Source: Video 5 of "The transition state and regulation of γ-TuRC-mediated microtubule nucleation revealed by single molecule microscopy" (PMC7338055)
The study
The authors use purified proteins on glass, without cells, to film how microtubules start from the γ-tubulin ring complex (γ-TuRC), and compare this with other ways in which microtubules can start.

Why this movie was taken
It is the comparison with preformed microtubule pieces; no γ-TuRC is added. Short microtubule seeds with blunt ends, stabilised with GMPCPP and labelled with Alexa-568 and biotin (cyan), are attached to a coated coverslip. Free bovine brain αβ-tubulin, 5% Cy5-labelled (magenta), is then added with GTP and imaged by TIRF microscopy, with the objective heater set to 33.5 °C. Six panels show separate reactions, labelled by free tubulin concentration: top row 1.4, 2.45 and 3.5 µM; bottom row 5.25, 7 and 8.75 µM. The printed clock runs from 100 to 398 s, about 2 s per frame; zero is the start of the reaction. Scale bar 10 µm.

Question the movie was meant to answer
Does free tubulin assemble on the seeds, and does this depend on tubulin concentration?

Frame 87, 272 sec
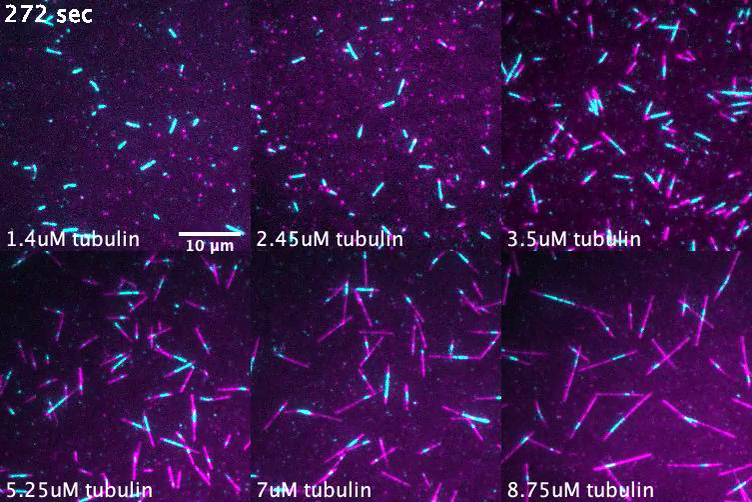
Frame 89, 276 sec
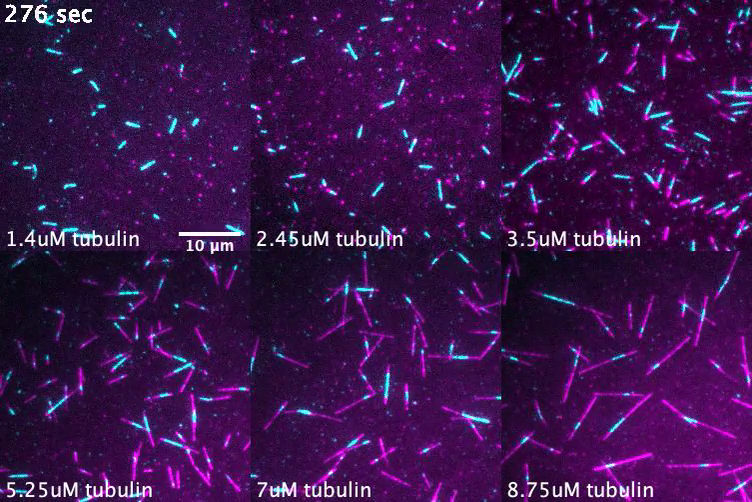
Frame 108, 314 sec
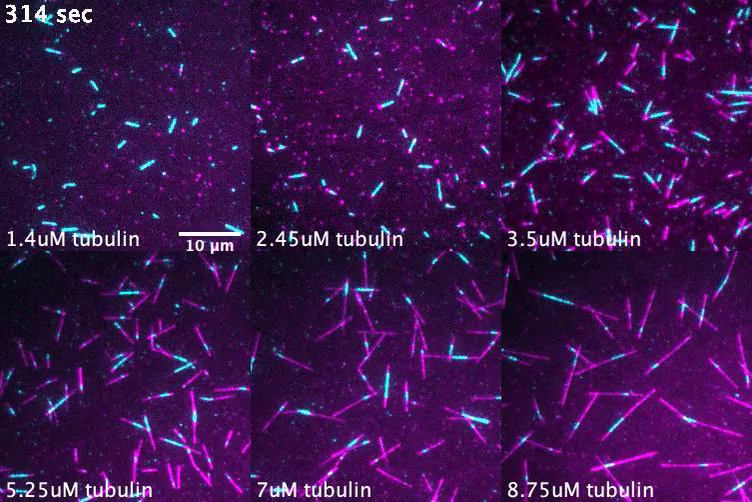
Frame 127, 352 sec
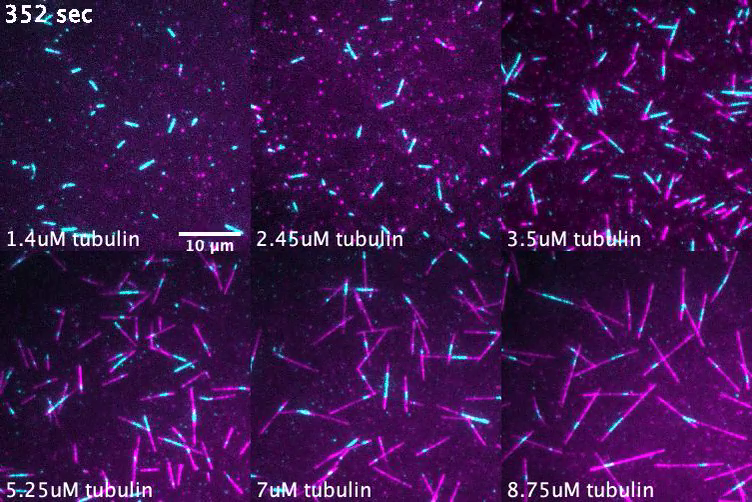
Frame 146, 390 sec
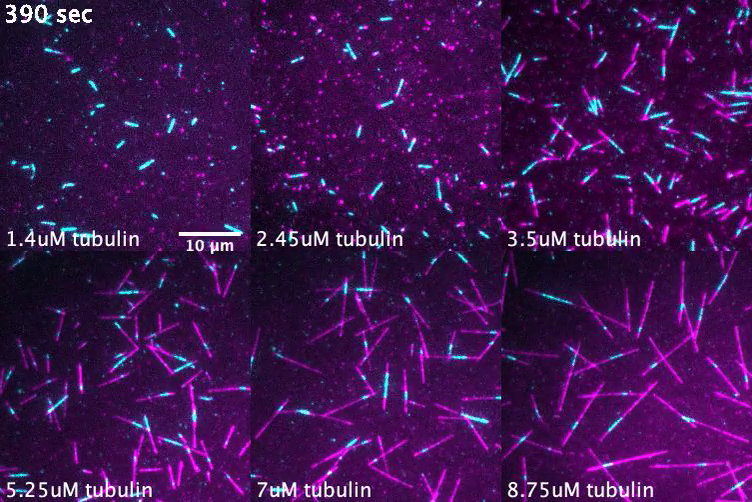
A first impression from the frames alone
The visiting polymer returns to the same place, longer, and appears to pivot about one end. Seen: the X appears at 270 s, is gone by 276 s and returns by about 340 s. One end (nearer the small seed with the long upward extension) lies at almost the same point on both visits, while the far end changes angle between about 346 and 352 s. By eye the polymer is roughly 6-7 µm on the first visit and about 8 µm on the second. Inference: this favours a tethered polymer that kept adding tubulin while out of the TIRF field over two chance landings of a free microtubule. The estimated gain (about 1-1.5 µm in some 75 s) is close to the rate of visible 8.75 µM ends. If so, growth away from the glass matches growth near it, and polymer can be missed. My notes mentioned the return but not the fixed end or the greater length. The lengths are rough.

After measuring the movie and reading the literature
Hidden microtubule swings back longer on its anchor
One microtubule that seems to appear, vanish and return longer is most likely growing from a tiny glass-bound seed and swinging its free part out of and back into the thin lit layer above the glass.

What is missing first: no deep-field view of the hidden phase exists, the dim spot cannot be proved to be a seed, and only one polymer with one gap was measured. The mechanism is therefore inferred.

What is seen: in the 8.75 µM reaction a Cy5 polymer crosses another microtubule at 270-274 s, is gone from 276 s and returns at 340 s until the end. Line signal is about 93 grey levels on visit 1, 2-5 in flanking frames, 76-111 on visit 2. One end lies at the same point on both visits within about 0.3 µm, while the free end turns from about 52 degrees to 40 and, between 346 and 348 s, back to 52. The first reader's observation is right.

At the fixed end, averaging the frames without the polymer shows a small Alexa-568 and Cy5 spot, present from the start and through the gap, 1.1 px from the end; chance gives this in 1-3% of cases for its brightness. The visitor is most likely an extension of a very short anchored seed that swings out of the thin lit layer. Three of five sites rendered in this panel, including this one, show a seed-anchored extension appearing or flicking. In Video 2, one full-length microtubule appears with its end on an existing γ-TuRC spot; none of the three movies gave a return with greater length.

Did it grow while hidden? Spot-to-tip length rises from 5.7-6.2 to 7.2-7.6 µm, about 1.25 µm/min, against 1.13-1.45 for five visible ends. The match is partly lucky: visit 1 fades along its outer half and visit 2 gains 1.2 µm in 12 s as the tip settles. The settled section runs back to about 6.7 µm at 272 s, within 0.5-1 µm of what was seen. No growth would need over 2 µm hidden, which fits poorly but is not excluded. Also against a simple account: Cy5 at the spot did not rise, no polymer base was found in the gap, and reaching 9 µm by 398 s needs a faster average (at least 1.36 µm/min) than its later 1.12.

The paper plots speeds covering this rate and counts assembly over observed seeds; the passages read do not discuss swinging. Whether this spot was counted in Fig. 3D is unknown. Pivoting of anchored microtubules is known in cells (abstracts). This is one clean example of a familiar TIRF limitation, with a modest caution about timing first appearance, not a new behaviour.

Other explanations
1. Two landings of free microtubules (about 4%). Against: shared end, spot there throughout, growth-compatible length. The no-seed, no-γ-TuRC movie shows no filaments at 7 and 10.5 µM in six stills; the paper puts spontaneous nucleation at 14 µM. For: spot Cy5 did not rise and no base was seen in the gap.
2. Same polymer held by a particle that is not a seed, or by a stuck end (about 5%). Not excluded by one spot; same pivoting.
3. Full length already on visit 1, with no hidden growth (10-15%, overlaps the best explanation). For: outer fade and the 12 s jump. Against: over 2 µm hidden needed, and an average of about 1.8 µm/min before 272 s, at the top of the plotted speeds.
4. Splice, dropout, focus or display artefact (<1%). Neighbours do not change in 85-90 or 119-122. The dropout at frame 84 is in the 5.25 µM panel.
5. Loss and full regrowth in the gap (<1%): over 7 µm in 66 s, about five times the growth rate.

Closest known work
Nearest opened: PMC7338055 (source): same assay, seed extension and growth speed reported; swinging out of the field not found in the passages read. PMC7280788 (single human γTuRC TIRF assay), opened by keyword only: similar anchored assay, no passage on pivoting, landing or hidden growth returned.
Not opened, abstracts only: PMC4127178 and PMC4863148, microtubules pivoting about a spindle pole; same geometry, but in cells and not about TIRF visibility. PMC11451753 and PMC9064298, interference reflection imaging of microtubules; nothing on hidden ends checked.
Established knowledge, not tested here: methylcellulose is added because free ends fluctuate away from the glass. What is left as new: one documented case, with a rough growth balance across one gap.

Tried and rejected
Single-frame contrast for the dim seed was ambiguous; drift-corrected averaging resolved it. G signal along the polymer during visits was rejected as seed evidence because magenta polymers leak a thin G line; X-absent frames were used. The 45-level length threshold broke up at the crossing and was dropped. Growth track d failed and was dropped. The event detector mostly finds small swings and an illumination change (1.4 µM, frames 86-91); it was not used to count. The search for a polymer base in the gap was negative. In Video 2 the automatic outline of the new polymer failed (209 px spread over the frame), so that event rests on the frames and on the base spot's Cy5 signal, about 65 before and 88-103 after landing. How many of the roughly 100 other spots of similar or greater brightness (which includes obvious seeds) carry hidden polymer was not counted.

